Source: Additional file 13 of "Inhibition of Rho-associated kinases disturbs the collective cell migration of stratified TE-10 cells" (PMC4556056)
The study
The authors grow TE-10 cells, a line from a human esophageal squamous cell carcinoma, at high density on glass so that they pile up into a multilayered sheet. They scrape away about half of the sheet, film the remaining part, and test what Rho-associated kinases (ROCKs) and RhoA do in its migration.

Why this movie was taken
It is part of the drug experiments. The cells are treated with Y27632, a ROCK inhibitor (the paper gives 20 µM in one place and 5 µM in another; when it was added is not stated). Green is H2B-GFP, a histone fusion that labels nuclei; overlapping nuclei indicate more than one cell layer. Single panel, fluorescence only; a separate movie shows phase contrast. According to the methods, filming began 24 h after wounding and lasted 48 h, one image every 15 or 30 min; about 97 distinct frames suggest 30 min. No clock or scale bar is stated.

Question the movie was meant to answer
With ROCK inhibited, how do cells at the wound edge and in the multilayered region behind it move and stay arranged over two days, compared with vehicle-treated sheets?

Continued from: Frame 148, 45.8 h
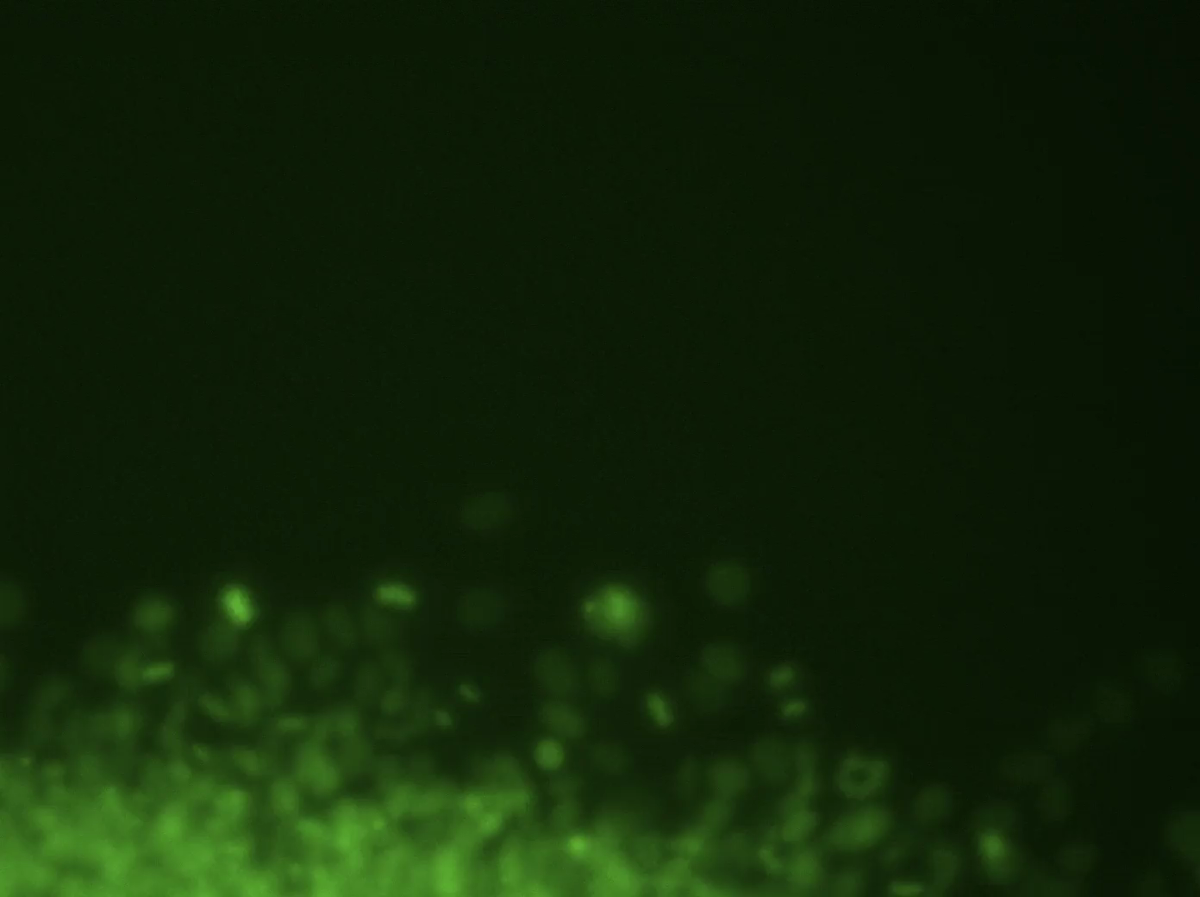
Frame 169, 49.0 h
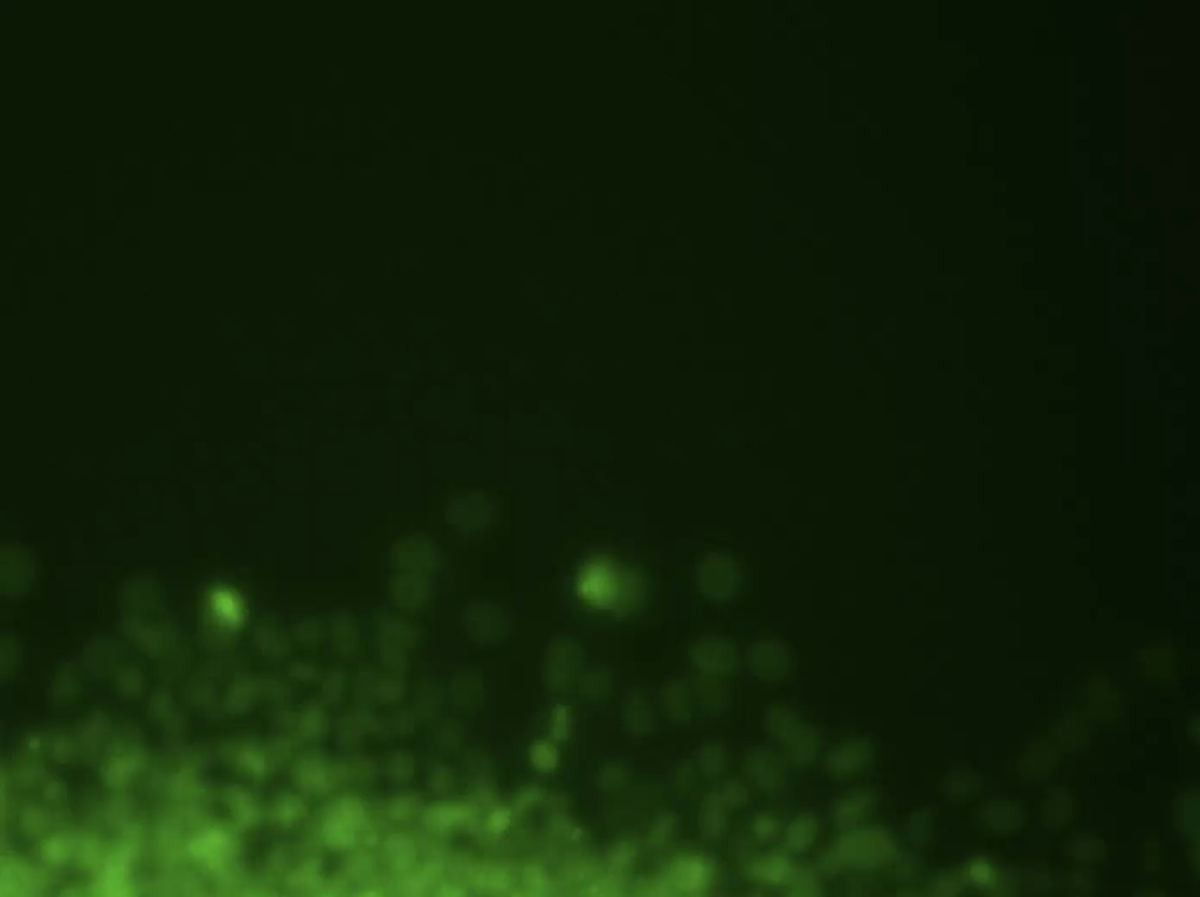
Mitosis continues to repopulate the TE-10 fringe without driving a broad advance, but one leading cell has stalled. Of the two first-row metaphase cells, one reaches anaphase by 46.9 h, and its wound-side daughter settles almost a nuclear diameter beyond the mother's position. The other stays a smooth, rounded cell in phase contrast and keeps its chromosomes in a compact plate that turns repeatedly through 49.0 h. More than three hours without separation suggests checkpoint delay, perhaps from chromosome or spindle defects in this cancer line; altered cortical tension under Y27632 could contribute, but neighbours divide, so a general block is unlikely.

The flank ring tips into an edge-on plate by 46.9 h and splits toward the wound by 47.9 h, confirming it was a metaphase plate. The divided first-row cell pinches deeply into two lobes at 46.9 h, so its cleavage furrow does ingress. Its daughter nuclei then draw close together by 49.0 h; shared cytoplasm would require that furrow to regress, while adherent sisters need no failure.

The foremost cell shifts only sideways. The layered body resolves further into single nuclei, through thinning or sharper focus.

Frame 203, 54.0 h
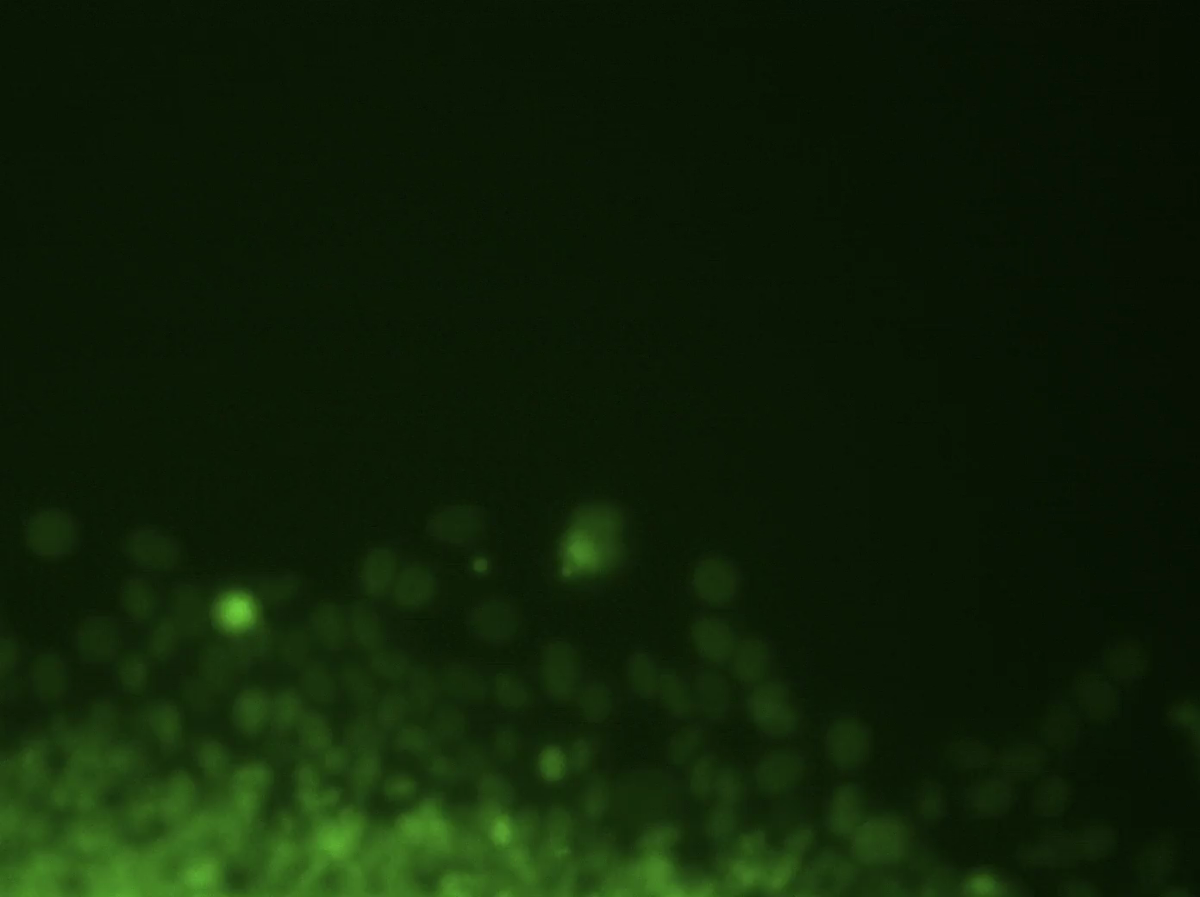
The TE-10 fringe keeps dividing and advances patchily. Two leading nuclei on the crowded flank gain about a nuclear diameter, while the foremost nucleus slips sideways and slightly back. This suggests local crawling rather than a coordinated push.

The stalled mitotic cell still has not divided. Its compact plate broadens into a smooth, bright disc around 51-52 h, with about half as much area again, over eight hours after alignment at the end. The cell stays smooth and round in phase contrast at 54.0 h, so a prolonged checkpoint arrest is likelier than death or slippage so far; the disc is probably a plate turned face-on or spread. Beside it, a neighbour reaches anaphase at 51.5 h, and a plate farther back splits by 50.0 h, so Y27632 does not generally block segregation.

The closely spaced first-row daughters pivot together from front-to-back to side-by-side without separating. A binucleate cell, after furrow regression, and two adherent sisters both fit.

The debris-bearing nucleus advances nearly a diameter with its speck, further favouring engulfment. From 52.7 h another small condensed chromatin body travels through the fringe and stops beside a front-row nucleus; in phase contrast it is round and refractile, like an apoptotic body. The layered body recedes slightly.

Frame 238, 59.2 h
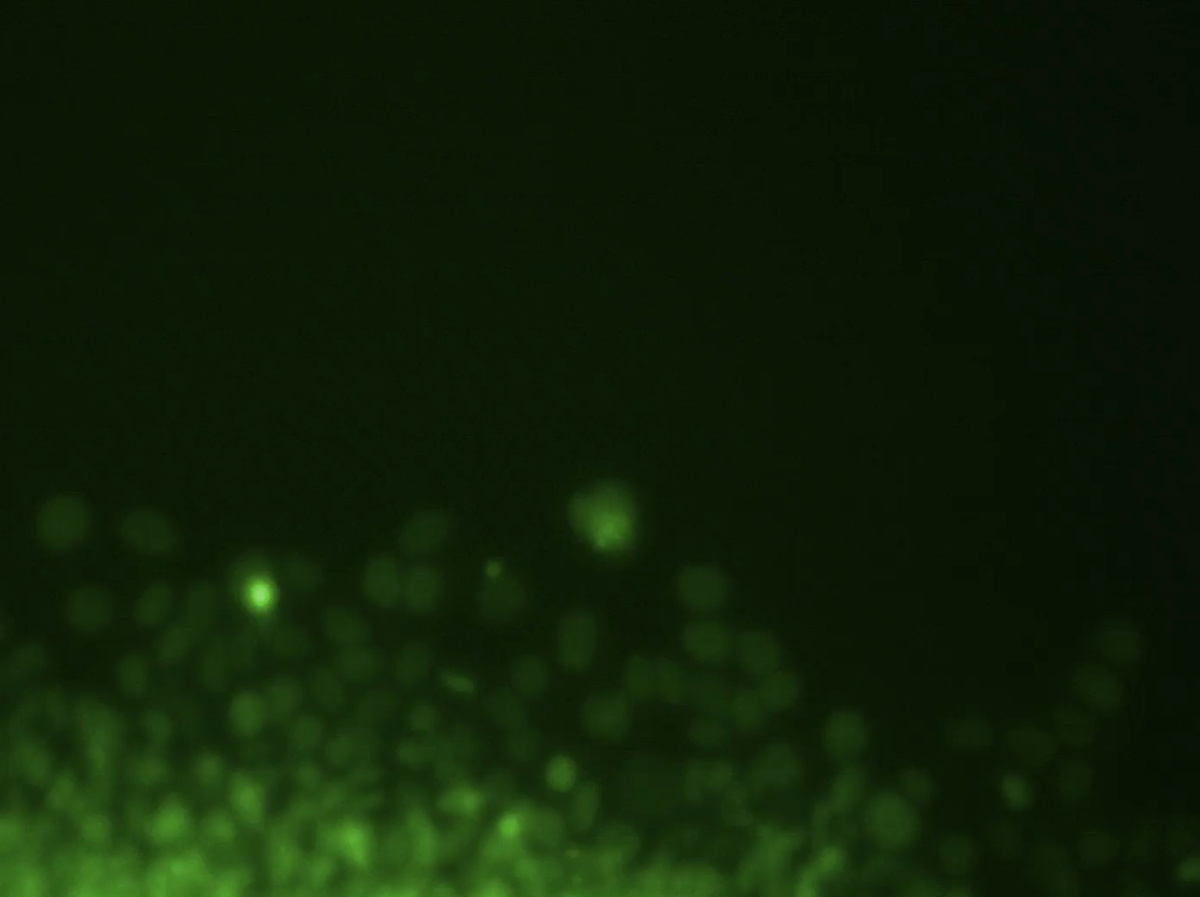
The arrested mitotic cell now dies rather than divides. After some nine hours with aligned chromosomes, its smooth round outline breaks into blebs by 55.0 h and then shrinks to a small refractile body in phase contrast. At the same time its H2B disc collapses to about half its area and grows brighter, and it stays unsegregated through 59.2 h. Blebbing with hypercondensed chromatin fits apoptosis out of mitotic arrest, although no fragments have separated. Other cells keep entering mitosis: plate-like chromosomes appear at the front of the layered body from 54.9 to 57.4 h, and another plate forms in the fringe by 59.2 h.

The leading TE-10 cells gain less than half a nuclear diameter, some drifting sideways or slightly back. Meanwhile the overlapping nuclei recede and the separable fringe widens, so upper cells are thinning or withdrawing rather than pushing the front.

The paired first-row nuclei remain side by side, which a binucleate cell or two adherent sisters would explain equally well. The bright mass on the debris-bearing nucleus changes position around it while both advance, compatible with engulfed debris moving inside the cell or a corpse sliding over it.

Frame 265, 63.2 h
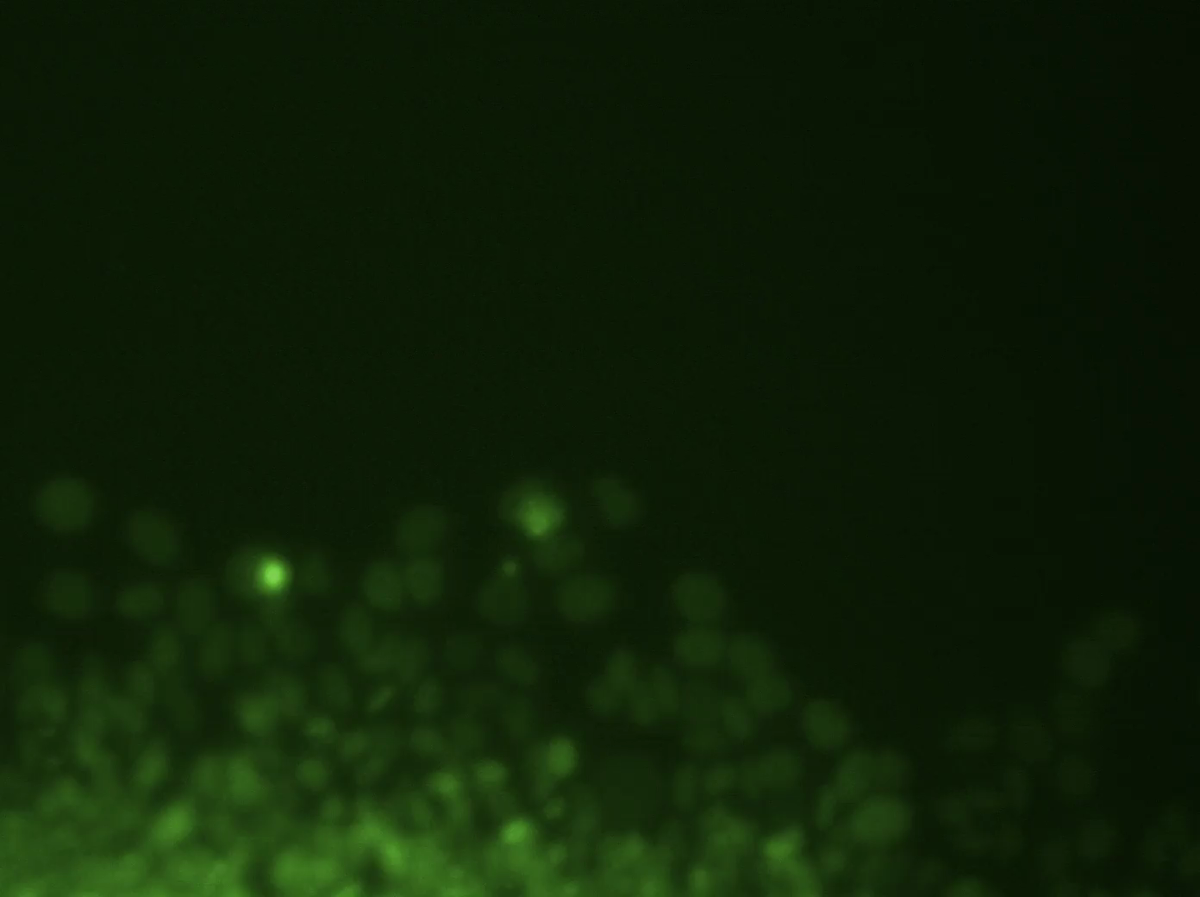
The front holds almost in place while cells behind it keep dividing. The fringe plate seen at 59.2 h splits by 60.0 h, a condensed flank cell separates into two masses at the same time, and new plate-like bars appear in the fringe by 63.2 h. Chromosome segregation therefore continues under Y27632, but most leading nuclei move less than half a diameter, some slightly backward.

At the central edge, the cell carrying the chromatin debris divides, probably into three. By 60.6 h it rounds up in phase contrast and its chromatin forms a Y-shaped plate; by 61.0 h its outline has pinched into three lobes, and by 63.2 h three dim nuclei lie around or under the bright debris. A tripolar spindle is a known error of cancer cells, often following extra centrosomes or an earlier failed division; debris lying along one arm could mimic the third arm, so this stays probable. The refractile debris stays with the dividing cell throughout, as engulfed or firmly attached cargo would.

The dead cell's chromatin stays a compact, unsegregated spot about 18 h after alignment. It shifts slightly wound-ward beside a faint nucleus, perhaps carried by a neighbour. The paired first-row nuclei remain together.

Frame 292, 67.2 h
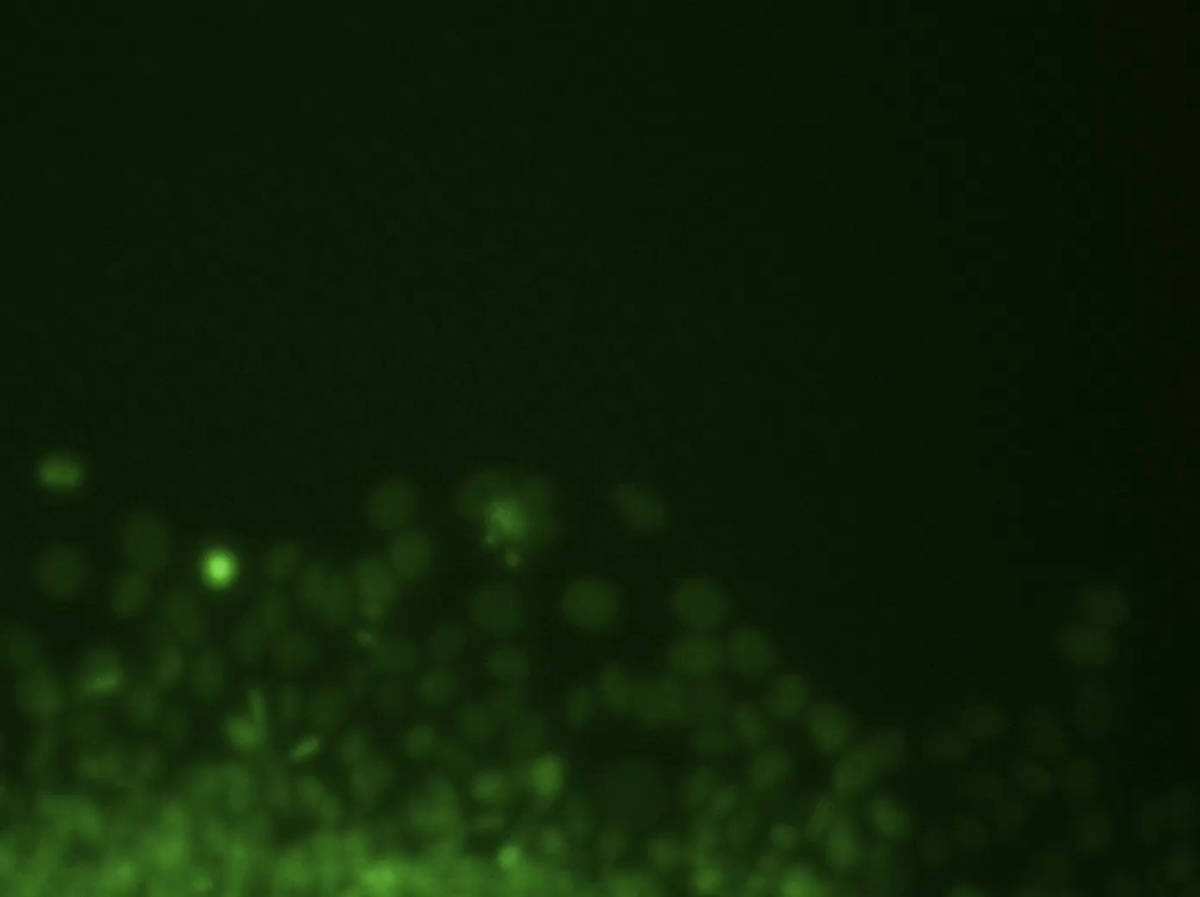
The dead cell's bright chromatin now appears to be cargo on a living neighbour that divides. The faint nucleus beside it condenses by 65.3 h, forming arms around the spot by 65.9 h, while the cell contracts around the refractile corpse in phase contrast. By 66.5 h a separate bar stands to one side and then dims, as daughter chromatin would; the other daughter is not resolved and may lie behind the glow. The spot survives unchanged and shifts sideways as the neighbour condenses, fitting an engulfed or attached corpse carried along.

At the central edge the debris mass is dimmer and granular. A small, separate apoptotic body leaves the nucleus it had rested beside and joins this mass by 65.9 h, so dead material is being gathered at one place; digestion is possible but not shown.

Mitosis continues elsewhere under Y27632. A foremost nucleus forms a ring at 65.9 h, then tips into an edge-on plate; a flank cell separates its chromatin by 66.5 h. One fringe plate splits by 64.6 h, but its neighbour remains unsplit for over three hours, suggesting another mitotic delay.

Most leading nuclei gain little, while the overlapping layers recede slightly, so proliferation still fills the fringe more than it advances the sheet.

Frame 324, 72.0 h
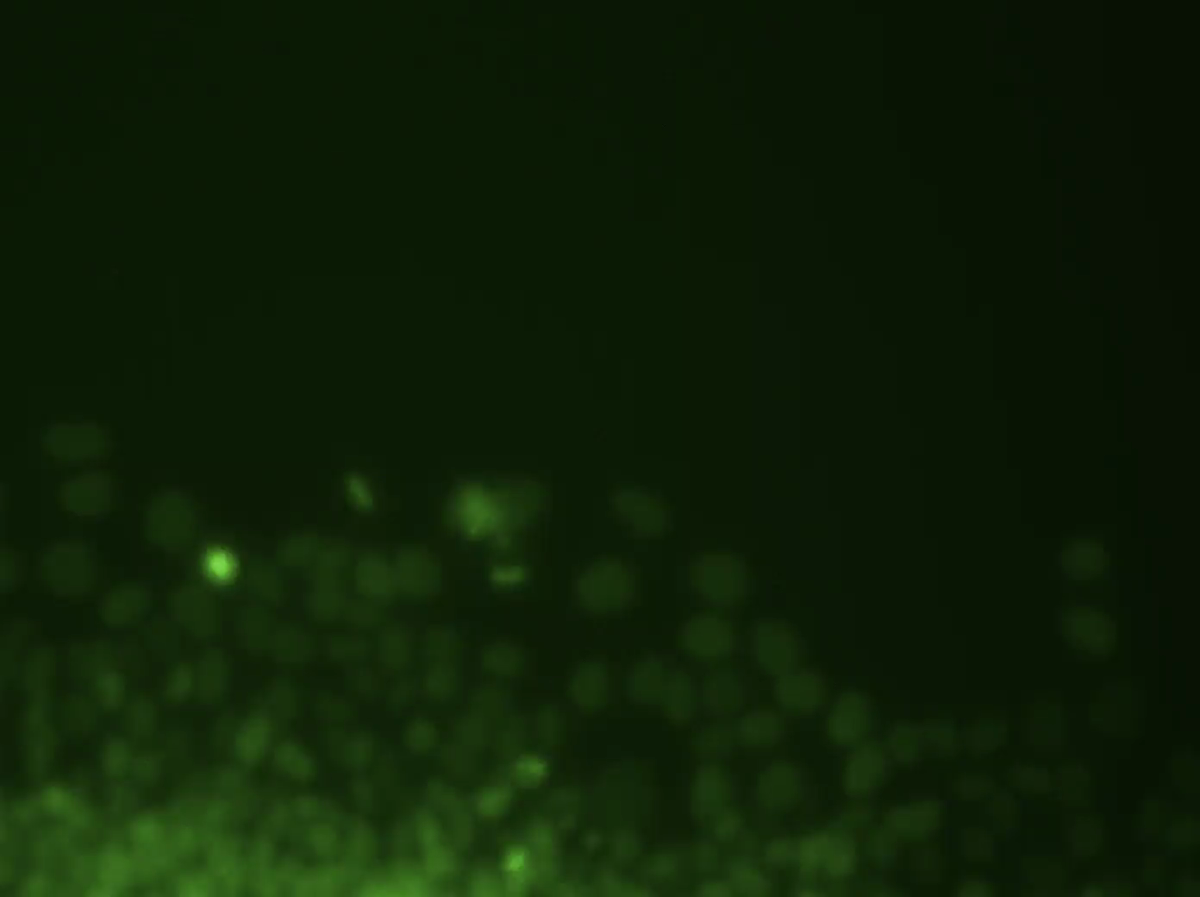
TE-10 cells at the margin keep dividing to the end of filming, and the front gains a little more ground. The foremost plate splits toward the wound by 68.0 h, with a furrow between two rounded lobes in phase contrast. Its daughters decondense by 68.9 h, and the leading one settles roughly half a nuclear diameter beyond the mother. The delayed fringe cell stays plate-like through 69.6 h, then separates along the margin by 71.0 h, about seven hours after its plate appeared, so its delay was probably a checkpoint pause that resolved. Two more edge nuclei go from round at 71.3 h to plates at 72.0 h, after creeping wound-ward in interphase.

The crowded-flank leaders and the outermost pair advance by half to nearly one diameter, but other leaders stay put, so movement remains uncoordinated. The overlapping layers recede slightly again.

The dead cell's chromatin persists unfragmented about 26 h after alignment, implying slow clearance.

Under Y27632 the sheet has survived, divided and crept forward in small, uneven steps. It ends as a wide fringe of single nuclei in front of a much thinner layered region.

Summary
TE-10 cells form a multilayered sheet in which basal traction, cell-cell junctions and myosin tension normally act together; Y27632 should reduce the ROCK-driven part of that tension. At 24.0 h, overlapping nuclei reach almost to the wound behind a narrow fringe. From 30 to about 32.5 h the layered body recoils by roughly three quarters of a nuclear diameter while the front cells hold, probably stretching the cells between them; it then recovers part of this. Mitoses appear from about 29 h and cluster at 41-47 h. Chromosomes mostly segregate normally, furrows ingress, and some wound-directed divisions place a daughter ahead of the mother. One first-row cell aligns its chromosomes by 45.4 h, never segregates them, and blebs and dies near 55 h. By 72.0 h the front has gained roughly three nuclear diameters along much of the margin. Meanwhile the overlapping region has thinned and receded, so the separable fringe deepens from about three to about eight nuclear diameters. Crawling, spreading and division probably all contribute.

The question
Largely answered, within few fields. Under Y27632, edge cells move slowly and unevenly: some advance, others stall, slip sideways or retreat, yet most keep neighbours and few scatter. In two vehicle fields filmed the same way the front advances about five to eight nuclear diameters in 48 h, roughly twice as far, and nearly continuously. A sheet given another ROCK inhibitor, HA1077, gains only one to two. The layers also differ. In vehicle the overlapping body follows the front and its H2B signal near the bottom of the field stays constant; under Y27632 that signal falls by about 60% while single non-dividing nuclei keep their brightness over the last 20 h, so the body really thins and is not merely bleaching. This is consistent with ROCK helping the layers to move as a unit. Limits: there is one Y27632 field, the vehicle sheets started with different densities and edge angles, and Y27632 has effects beyond ROCK in keratinocytes (PMC10508688). Nuclei cannot reveal junctions, myosin activity or which layer moved.

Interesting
1. Dead cells travel with dividing ones. The arrested cell's chromatin persists to 72.0 h, apparently carried by a neighbour that divides around 66 h, and the debris at the central edge stays with a cell that divides near 61 h. Epithelial cells can digest nearby corpses (PMC11390485). Death is clear; engulfment is uncertain. Membrane and lysosome markers with confocal imaging would test it.

2. The debris-carrying cell probably divides into three: its chromatin forms a Y, its outline three lobes, and three nuclei follow. Two sister nuclei from a first-row division at 46.9 h also stay paired to 72.0 h, although their furrow ingressed, so a binucleate cell is only possible. ROCK inhibition need not be the cause: a paired-nucleus cell at a vehicle edge stays paired for over 30 h, condenses as one mass by 59 h and never segregates. Spindle-pole and membrane labels, with counts with and without drug, would decide.

3. Mitoses cluster in the thinning fringe at 41-47 h, several pointing toward the wound. Stretch can promote epithelial division (PMC12571905), and cell shape orients it in Xenopus tissue (PMC6381790). The cause here is a guess, and plates also become more frequent in vehicle sheets as they spread, so division is not a special response to the drug. FUCCI reporters, spindle-angle measurements and blocking division would test the cause and its share of the advance.

